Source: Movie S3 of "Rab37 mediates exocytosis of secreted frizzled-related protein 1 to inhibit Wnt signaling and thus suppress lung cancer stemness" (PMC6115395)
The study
The authors work with human lung cancer cell lines and ask how Rab37, a small GTPase of the vesicle trafficking machinery, relates to SFRP1, a secreted antagonist of Wnt, and to stem-like properties of the cells. They compare cells carrying empty vector, wild-type Rab37, a constitutively active GTP-bound mutant (Q89L) or a dominant negative GDP-bound mutant (T43N).

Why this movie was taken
It is the Q89L condition in a set of four live-cell movies, one per cell line. PC-14 cells stably expressing Flag-Rab37 Q89L were transfected with GFP-tagged SFRP1 (green) 16–18 h before imaging. Total internal reflection fluorescence (TIRF) microscopy with a 100x objective records fluorescence within about 100–200 nm of the interface, close to the plasma membrane at the glass. Single panel; only green is seen in the frames supplied. One image every 3 s for about 2 min; the printed clock reads minutes:seconds. Scale bar 20 µm.

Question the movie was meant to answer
How does the GFP-SFRP1 signal near the plasma membrane behave over time in cells expressing the Q89L form of Rab37?

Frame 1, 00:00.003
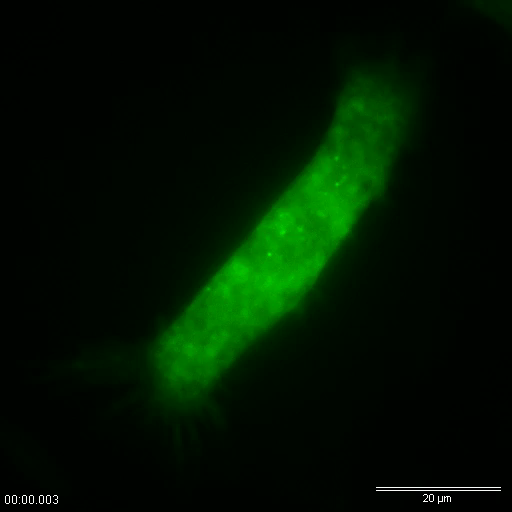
This PC-14 lung cancer cell is making a protein for export: GFP-SFRP1, a secreted Wnt antagonist. Secreted proteins normally enter the ER, pass through the Golgi and leave in carriers that dock and fuse with the plasma membrane. Rab GTPases govern such traffic; in their GTP-bound form they recruit effectors that move, tether and help fuse vesicles. Q89L holds Rab37 in that active form, so the movie asks whether SFRP1 carriers reach the basal membrane and discharge there. Rab37 itself is not seen, only its possible cargo.

At the start, the cell already holds plenty of SFRP1 near the glass. A few small, sharp puncta, mostly in the middle of this roughly 60 µm long cell, are probably carriers close to the membrane. They sit on a broad, mottled signal that may combine SFRP1 in ER and deeper compartments with protein bound at the cell surface; some light from deeper in the cell probably contributes, since TIRF is rarely perfect. Faint thin processes, either filopodia or retraction fibres, extend from both ends, so SFRP1 may also lie along their membrane. One end carries the wider fan with the longest processes, and I call it the process-bearing end. One frame cannot tell docked vesicles from passing or endocytic ones. Fusion would show as a punctum that brightens, spreads and vanishes.

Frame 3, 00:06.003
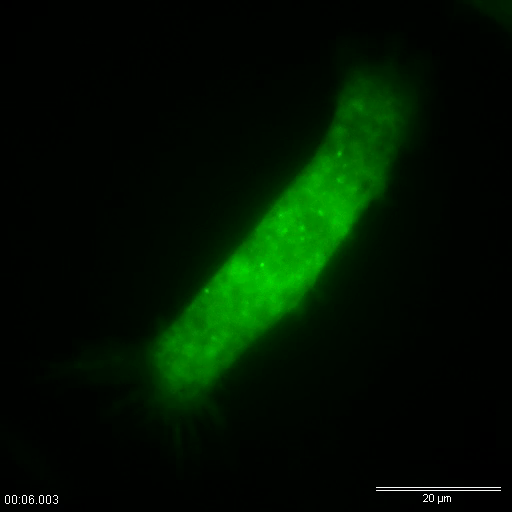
The cell is moving SFRP1-filled carriers along its underside, which strengthens the reading of the puncta as vesicles rather than fixed surface patches. If the matches between frames are right, one bright carrier in mid-cell travels about 2 µm in 6 s, in two steps of similar direction, toward the end bearing the thin processes. A carrier nearer the other end shifts about 1 µm the opposite way, so this is not the whole cell drifting. An average of 0.3–0.4 µm/s could reflect motor-driven runs with pauses along microtubules, or slower actin-based transport; two steps are too few to exclude diffusion.

Others, such as one at the cell margin, barely move and may be tethered near the membrane. Some mid-cell puncta dim while neighbours sharpen, probably as vesicles change depth within the thin illuminated layer. I see no punctum flare and spread, so there is no clear fusion yet, though a 3 s interval could miss one. Direction alone cannot separate outbound from endocytic carriers.

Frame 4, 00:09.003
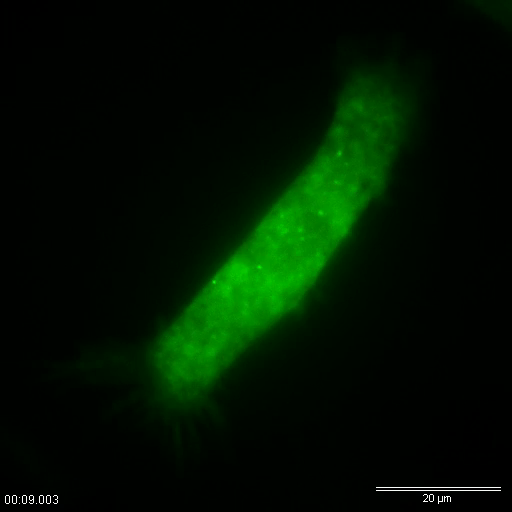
A carrier that seemed parked at the cell margin has now set off, so the earlier suggestion that it was tethered there no longer holds, or held only briefly. If it is the same vesicle, it covers about 2 µm in 3 s, roughly 0.6 µm/s, parallel to the cell's long edge and away from the end with the thin processes. A pause followed by a fast run along the edge fits a motor engaging a microtubule that probably lies along the cell's axis. One vesicle vanishing as another appears remains possible.

The mid-cell carrier slows to about 0.5 µm in this interval, still heading toward the process-bearing end, so carriers travel both ways at once. Others, including bright ones toward the opposite end, hold position and may be docked or waiting. The margin carrier stays compact, with no spreading flash, so it shows transport rather than SFRP1 release.

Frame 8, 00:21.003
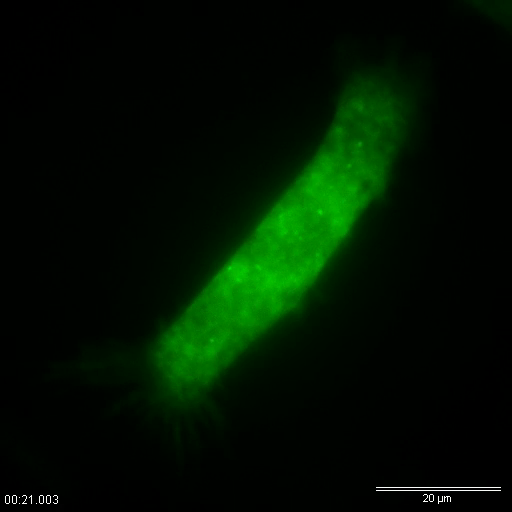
The margin carrier keeps running, which supports motor-driven transport over diffusion or mistaken identity. It barely moves for the first 3 s, then covers about 3 µm in 9 s in three similar steps, always along the cell's edge and away from the process-bearing end. At 0.3–0.4 µm/s, slower than its earlier burst, it could be following a microtubule with short pauses missed between images, or an actin bundle under the edge. It stays compact, so it is still in transit.

Elsewhere, carriers exchange with the near-membrane layer. The mid-cell carrier dims within 3 s, then persists faintly in place, with no spreading halo. It probably moved slightly deeper, though brief or partial cargo release cannot be excluded. Another punctum nearer the far end flickers but holds its position for 12 s, as a tethered vesicle would. Near the process-bearing end a faint spot sharpens, probably a vesicle approaching the membrane. None of this shows clear SFRP1 discharge yet.

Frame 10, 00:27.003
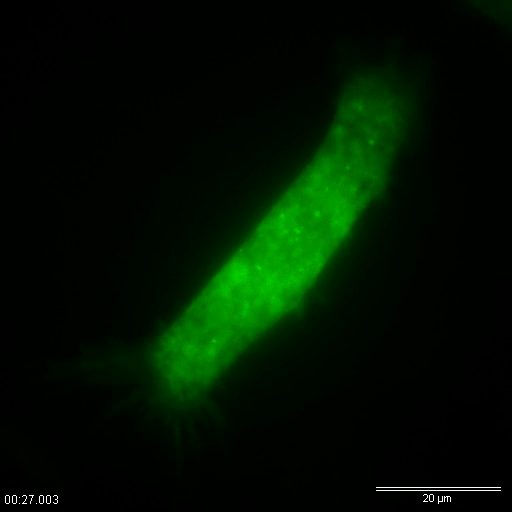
The cell still drives its margin carrier along the edge, and the vesicle now seems to leave the near-membrane layer. If it is the same carrier, it brightens sharply within 3 s while advancing about 1.4 µm. In the next 3 s a much dimmer spot appears roughly 2 µm farther along the same path, so transport continues at about 0.4–0.7 µm/s. A vesicle tilting toward the membrane and then deeper would brighten and dim like this. Partial SFRP1 release is another possibility, since fusion can also begin with a flash, but no spreading cloud is visible and a 3 s interval could miss one.

Several mid-cell puncta sharpen, probably SFRP1 vesicles reaching the membrane zone as others leave it. A bright carrier beside them and one near the process-bearing end stay within about 0.5 µm, consistent with tethering. The cell is clearly exchanging carriers at this surface, but secretion is still unproven.

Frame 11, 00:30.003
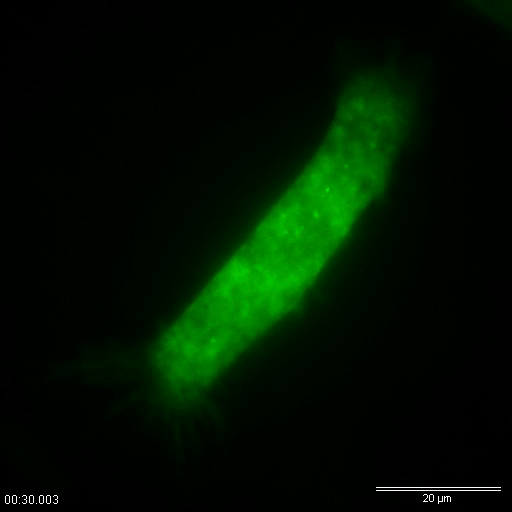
The cell keeps turning over SFRP1 carriers at its underside, mainly in place rather than by travel. One mid-cell punctum brightens clearly without shifting, as a vesicle would if it settled closer to the membrane, though a flash at the start of fusion is possible. Its bright neighbour stays within about 0.5 µm, probably tethered.

Another punctum, closer to the process-bearing end of mid-cell, is sharp at 27 s and gone by 30 s, leaving no halo. It may have moved deeper or out of position, or it may have fused: soluble cargo released under a cell can disperse within a second or so, so a missing halo at 3 s sampling does not rule out secretion. Several other puncta dim in place, including those near both ends, so a slight focus change could contribute.

The margin carrier is now barely detectable, perhaps 0.5 µm farther along, so its run has probably slowed.

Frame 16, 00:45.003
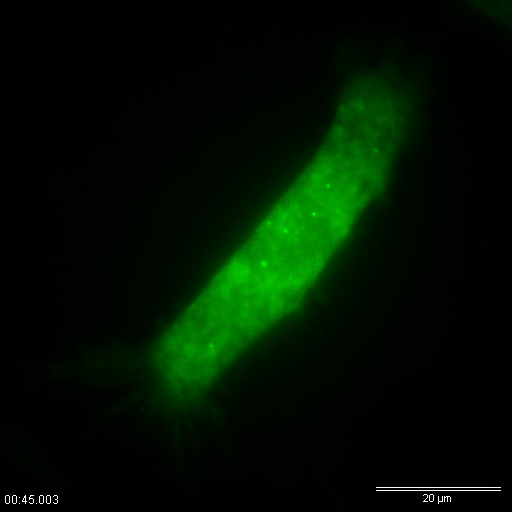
The cell sets its margin carrier moving again, so the 27 s reading that it was leaving the membrane zone holds only briefly. If it is one vesicle, it stays faint and creeps slowly from 30 to 36 s, is lost at 39 s, then reappears bright at 42 s, about 3 µm farther along the edge. It covers roughly another 2 µm by 45 s as it dims, still away from the process-bearing end. Pauses between runs of about 0.5–0.6 µm/s suit a motor detaching and re-engaging a track, though a new vesicle could have arrived.

The punctum lost at 30 s toward the process-bearing end is back in the same place at 33 s, which weakens fusion as the reason for its loss. It then flickers, fainter at 36 and 42 s and brighter at 39 and 45 s, so its vesicle probably moves in depth faster than the 3 s interval can follow. Two mid-cell carriers remain within about 0.5–1 µm for 15 s, consistent with tethering. One of them fades at 36 s and recovers by 39 s, while the other keeps its strength at 36 s, so a whole-cell focus change is an unlikely cause. No spreading SFRP1 release is visible.

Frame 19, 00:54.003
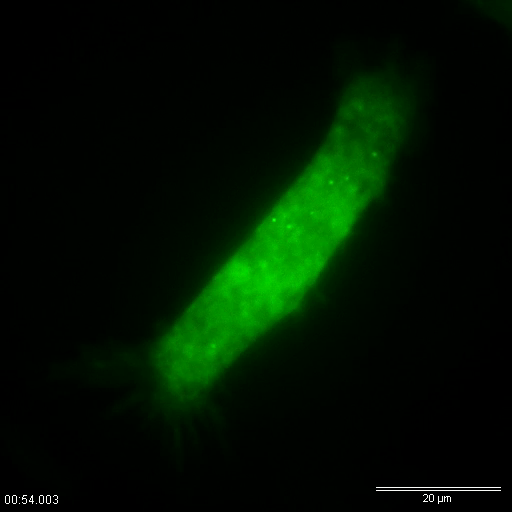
The cell brings its long-running margin carrier to a pause at the mid-cell edge. If it is one vesicle, it advances another 1 µm or so by 48 s, is lost at 51 s, and is bright and compact at 54 s within about 0.5 µm of where it was. From the start of its run near 6 s it has then covered about 16 µm, averaging roughly 0.3 µm/s with its stops. The slower end of the journey may mean a tether or cortical actin now holds it, though the gap at 51 s leaves its identity open.

The carrier that flared toward the process-bearing end at 45 s has lost most of its SFRP1 signal by 48 s, but a clear punctum is back there at 51 s before it softens again. Neighbouring carriers stay bright at 48 s, so a focus change is an unlikely cause. A vesicle that keeps flickering like this more probably shifts in depth than empties. A mid-cell carrier, sharp at 48 s, dims by 51 s almost in place, which could be either.

Two other mid-cell carriers creep 0.7–0.9 µm away from the process-bearing end over 9 s, while one nearer the opposite end shifts about 0.7 µm the other way, so the cell is not simply drifting. I see no spreading cloud, so secretion remains unproven.

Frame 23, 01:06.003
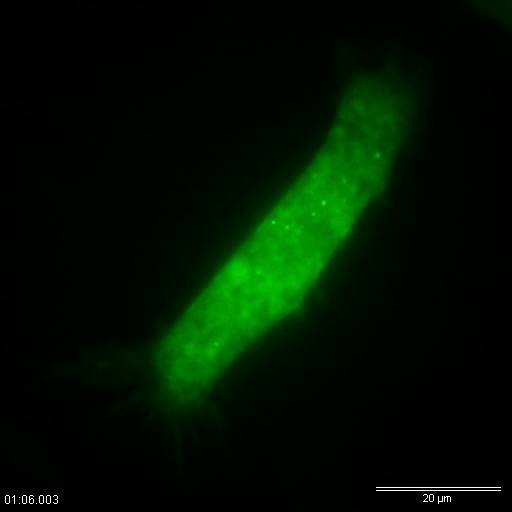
The cell sets a previously slow carrier moving, so lingering near the membrane does not commit an SFRP1 vesicle to fuse there. If it is one vesicle, a mid-cell carrier creeps about 0.4 and then 0.6 µm in successive 3 s steps, then covers about 1.1 and 1.7 µm, ending nearly 3.5 µm closer to the process-bearing end. A rise from 0.1 to over 0.5 µm/s probably means that a loose tether gave way and a motor took over. It arrives bright and compact, its cargo apparently intact.

Near the process-bearing end, another carrier moves about 1 µm toward that end, brightens, then reverses and dims, as a confined vesicle or one pulled by opposing motors could. The carrier at the mid-cell edge stays within about 0.5 µm for the full 12 s, consistent with tethering. A punctum beside this group appears at 57 s, holds until 63 s, then fades without a spreading halo: probably a brief visit to the membrane, though unresolved fusion remains possible.

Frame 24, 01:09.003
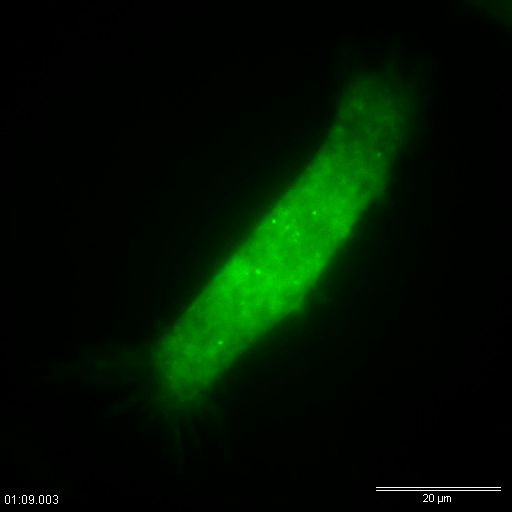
The cell loses its brightest mid-cell SFRP1 carrier, probably the one that had just completed a run, within 3 s. No halo remains where it was, and other carriers sharpen in the same interval, so a focus change alone is an unlikely explanation. It may have fused and released its cargo too fast to catch, or moved deeper. Alternatively, it ran on about 2 µm toward the process-bearing end: a punctum now sits there, brighter than the small one seen nearby before. At 0.7 µm/s that would extend the earlier run, but the small carrier could equally have stayed and brightened. Secretion therefore remains unproven.

Meanwhile, a faint spot farther toward the process-bearing end brightens almost in place, probably as its vesicle nears the membrane. Another, close to that end, brightens while moving about 0.8 µm away from it. The carrier at the mid-cell edge stays within 0.5 µm, still consistent with tethering.

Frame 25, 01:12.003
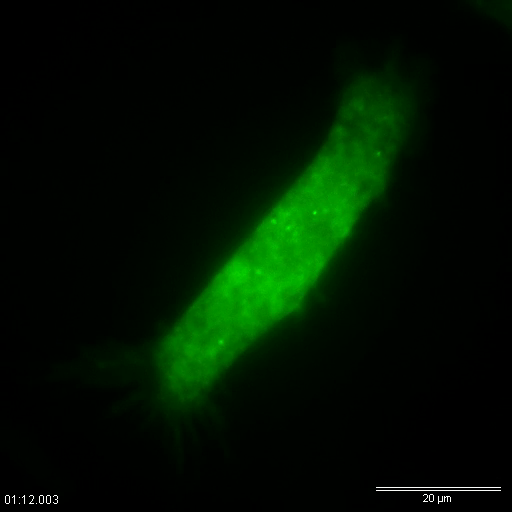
The cell pauses long-distance transport along its underside: every SFRP1 carrier I can match stays within about 0.3 µm over these 3 s, so the changes are in signal rather than position. The carrier at the mid-cell edge, steady for many frames and probably tethered, dims clearly without moving. The one toward the process-bearing end that brightened at 69 s also falls to a faint, soft spot in place. Two other mid-cell carriers stay sharp or sharpen slightly, so a whole-cell focus change is an unlikely cause.

Both dimming vesicles probably rocked away from the membrane, perhaps on a flexible tether, although partial cargo release would look similar. Neither leaves a clear spreading cloud, so secretion remains unproven. The carrier close to the process-bearing end, which had just moved about 0.8 µm, now holds still, consistent with short movements between stops.

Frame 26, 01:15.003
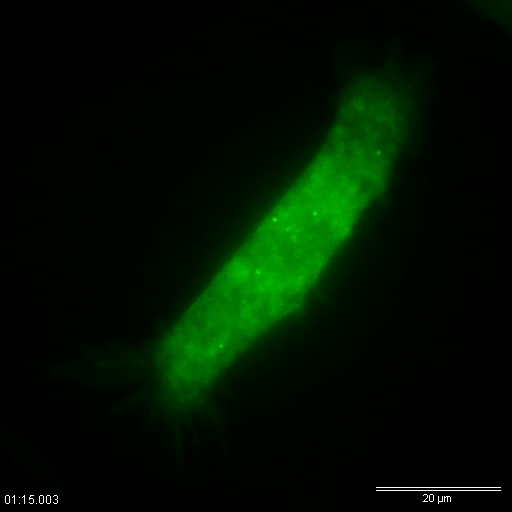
The cell brings back SFRP1 signal at both sites that had dimmed by 72 s, which favours vesicles rocking toward and away from the membrane over cargo release. The carrier at the mid-cell edge is compact and bright again within about 0.3 µm of its earlier position, and the one toward the process-bearing end sharpens almost exactly in place. A vesicle that had emptied would not regain its cargo in 3 s, though a new carrier reaching the same site is possible. The broad cell signal is slightly weaker, so stronger illumination does not explain the recovery.

A third mid-cell carrier dims nearly in place, leaving no spreading halo, while a faint spot just beside it sharpens; vesicles there are probably changing depth independently. The carrier nearest the process-bearing end slips about 0.6 µm back toward that end, largely undoing its 69 s movement, as a loosely tethered or confined vesicle could. Secretion is still unproven.

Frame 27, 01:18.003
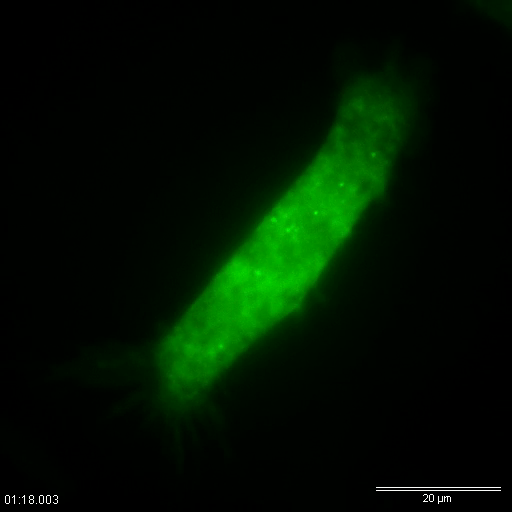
The cell brings an SFRP1 carrier back into the near-membrane layer. A sharp punctum now sits between mid-cell and the end opposite the main fan of processes, where none was distinct 3 s earlier. A carrier had faded within about 1 µm of this spot between 60 and 69 s, and the nearest other clear carriers are some 6 µm or more away. The same vesicle has therefore probably risen again, still loaded, although a new arrival is possible. A cluster of faint mid-cell spots also sharpens nearly in place, as if its vesicles moved closer to the membrane.

The carrier at the mid-cell edge and the one toward the process-bearing end soften again without moving. Another mid-cell carrier stays crisp, so each vesicle is probably changing depth independently. The edge carrier looks slightly broader, which could be early cargo release, but no cloud extends beyond it and it has recovered from dimming before. Near the opposite end, a carrier shifts about 0.9 µm inward from the margin, with its cargo still compact. Approach to the membrane is better supported here than discharge.

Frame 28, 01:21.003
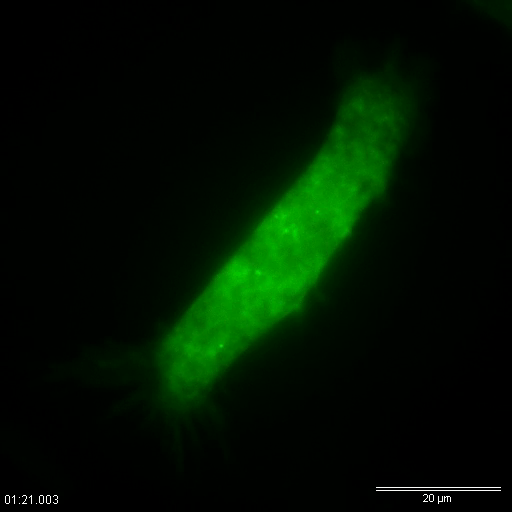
The cell loses two SFRP1 carriers from the membrane zone in the half away from the main fan of processes. The punctum that sharpened there at 78 s is gone after one interval, and so is the one that had just moved inward from the margin. Neither leaves a halo or a clear match nearby, so the visit noted at 78 s was brief. They may have fused and dispersed SFRP1 unseen, moved deeper or run off.

Two carriers toward the process-bearing end sharpen in place over the same 3 s. A uniform loss of signal is therefore unlikely, but a slight tilt in focus or membrane height could explain the regional difference.

The mid-cell edge carrier becomes smaller and dimmer, perhaps shifting 0.7 µm away from the processes. Its broader look at 78 s has not grown into a spreading cloud, which weakens early release there without excluding partial loss of cargo.

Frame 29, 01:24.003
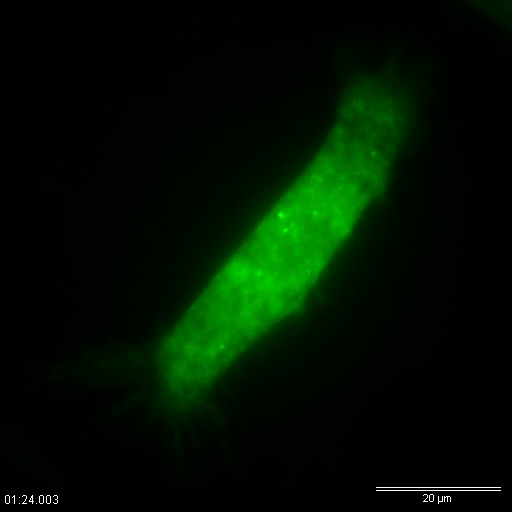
The cell restores a strong SFRP1 signal at its mid-cell edge, which further weakens the idea that the carrier there was emptying at 78–81 s. A bright punctum now lies between two faint spots seen there 3 s before, within about 0.7 µm of either. One vesicle probably returned to the membrane, although two could have converged or a fresh one arrived.

In the half away from the main fan of processes, a punctum reappears within about 0.2 µm of where one was lost at 81 s. The same carrier most likely dipped out of the membrane zone and came back still loaded, so that loss is unlikely to have been a fusion; a second vesicle using the same site is less probable. The other carrier lost in that half has not returned. Two carriers toward the process-bearing end dim in place, reversing their last change. This see-saw between the two ends supports a slight tilt in focus or membrane height as part of the cause. Yet in mid-cell one carrier sharpens as close neighbours soften, so vesicles probably also move in depth individually. No spreading release is visible.

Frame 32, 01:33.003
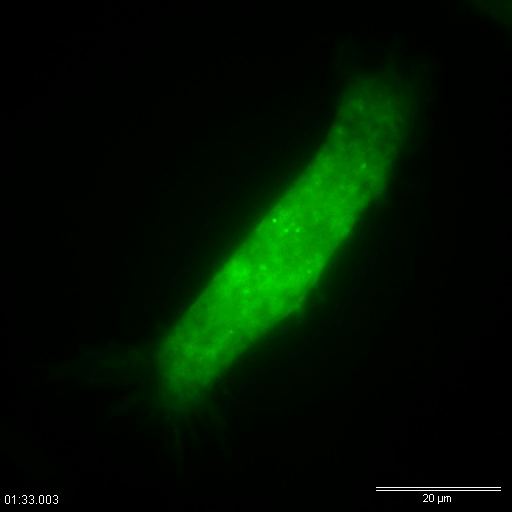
The cell returns to moving SFRP1 carriers along its underside, and two of them now head inward from opposite ends. The carrier near the process-bearing end and the one that appeared near the far margin at 84 s both hold still until 87 s. By 93 s each has advanced about 2.5 µm toward mid-cell, averaging roughly 0.4 µm/s. Stop-then-run motion again suggests motors engaging tracks. If microtubule minus ends lie near the cell centre, dynein could be pulling these vesicles inward, as recycling or failed delivery, but track polarity is not visible.

The long-parked carrier at the mid-cell edge also slips about 1.3 µm toward the process-bearing end after 87 s, still compact, so any tether there was reversible. Close by, one carrier stays put throughout, and a neighbour that sharpened at 87 s holds for 6 s, which rules out whole-cell drift. Another flickers in place from frame to frame. Fusion remains unseen, and carriers leaving intact suggest that time near the membrane does not by itself mean discharge.

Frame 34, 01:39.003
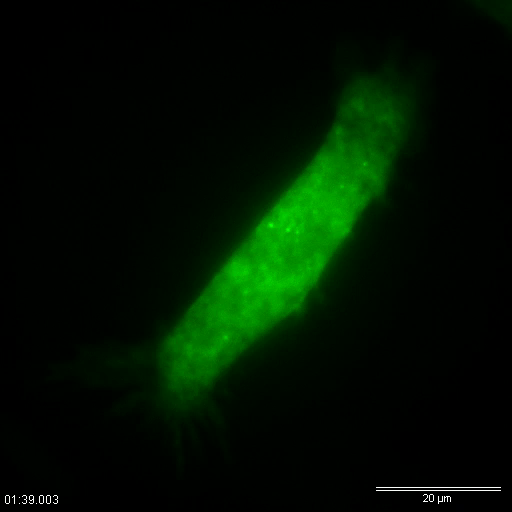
The cell halts or reverses its SFRP1 carriers, so the inward runs seen at 93 s were not sustained delivery toward the centre. The carrier near the process-bearing end turns back, moving about 0.6 µm toward that end in each 3 s step and brightening as it goes, probably as it nears the membrane. The one from the opposite end stops and stays within about 0.5 µm. Reversal fits opposing motors or a change of track, and weakens a simple dynein-driven retrieval.

The carrier at the mid-cell edge slips another 1 µm toward the process-bearing end by 96 s, then stops, still bright and compact: another short run ending in a pause. Its closest bright neighbour holds position, so the cell itself is not drifting.

Near the opposite long edge, a sharp punctum is lost by 96 s without a halo, while another sharpens elsewhere in mid-cell and then fades. Depth changes or unresolved fusion could explain either; no clear discharge is visible.

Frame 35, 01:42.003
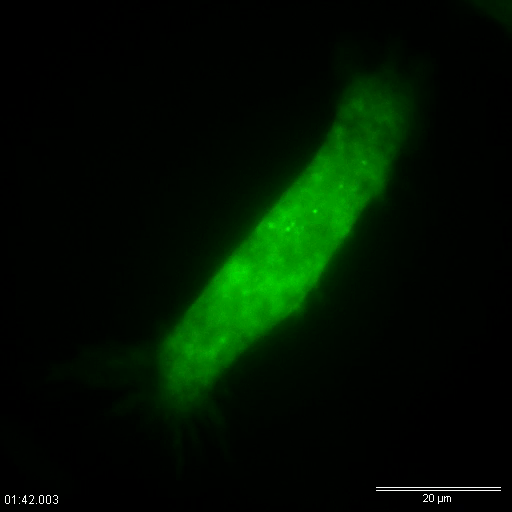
The cell brings one SFRP1 carrier up to its basal membrane while the one parked at the mid-cell edge loses its sharpness. A faint mid-cell spot becomes the brightest compact punctum within 3 s, almost exactly in place, so its vesicle probably rose towards the membrane; the first flash of a fusion would look the same.

The edge carrier dims and looks slightly broader without moving. Its close neighbour stays sharp, so a general focus change is unlikely. Partial SFRP1 release is possible, but no cloud extends beyond the spot, and after similar softening at 78–81 s a compact signal returned here, so a vesicle backing off fits equally well. Beside it, one punctum fades while a small one about 1.5 µm away sharpens. The small one had been faintly present there since about 84 s, so these are probably two separate vesicles rather than one that hopped.

The carrier near the process-bearing end makes a third step of roughly 0.6 µm towards that end, now dimming, which suggests sustained slow transport. The one nearer the opposite end remains parked.

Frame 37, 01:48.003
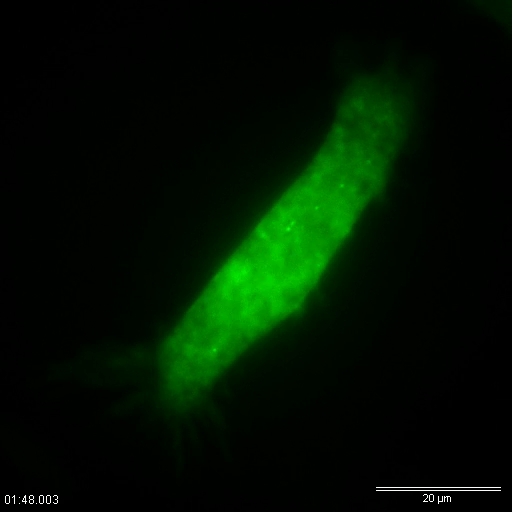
The cell sets its mid-cell edge carrier moving again, which weakens the idea that it was releasing SFRP1 at 102 s. If it is the same vesicle, it slides about 1.8 µm along the edge toward the process-bearing end by 105 s (roughly 0.6 µm/s), then slows to about 0.4 µm and dims. A vesicle that softened, stayed filled and then ran was more likely shifting depth or changing tethers than emptying.

The carrier nearest the process-bearing end advances too, slowly at first (about 0.4 µm), then by about 1.7 µm, arriving compact and bright. This continues the stepwise outward run. The bright pair in mid-cell keeps its position, so the cell is not drifting.

The mid-cell punctum that flared at 102 s loses much of its signal by 105 s and shifts about 0.5 µm, yet a small sharp spot persists at 108 s. Retreat from the membrane or partial release could explain this; with no spreading cloud, secretion remains unproven.

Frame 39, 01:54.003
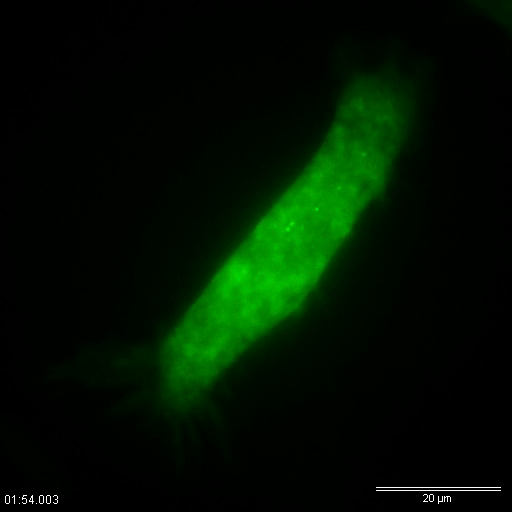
The cell loses two mobile SFRP1 carriers from its membrane zone while its parked ones stay. The carrier near the process-bearing end, bright and compact after its run, is gone by 111 s, with no halo and no clear match nearby. The mid-cell edge carrier brightens slightly almost in place at 111 s, then is lost by 114 s, also without a halo. A rise and loss fits fusion, but this rise is small and the same carrier has faded and returned before, so retreat from the membrane or a run out of the layer is at least as likely. The bright mid-cell pair stays sharp, making a whole-cell focus change an unlikely cause.

That pair and a neighbour, which sharpens by 114 s, still look tethered. Toward the opposite end, one carrier dims and creeps about 0.6 µm. Another shifts about 0.4 µm, mostly sideways, and then 1.2 µm away from the process-bearing end, still compact. Carriers clearly keep visiting and moving along this surface, but SFRP1 discharge is not resolved.

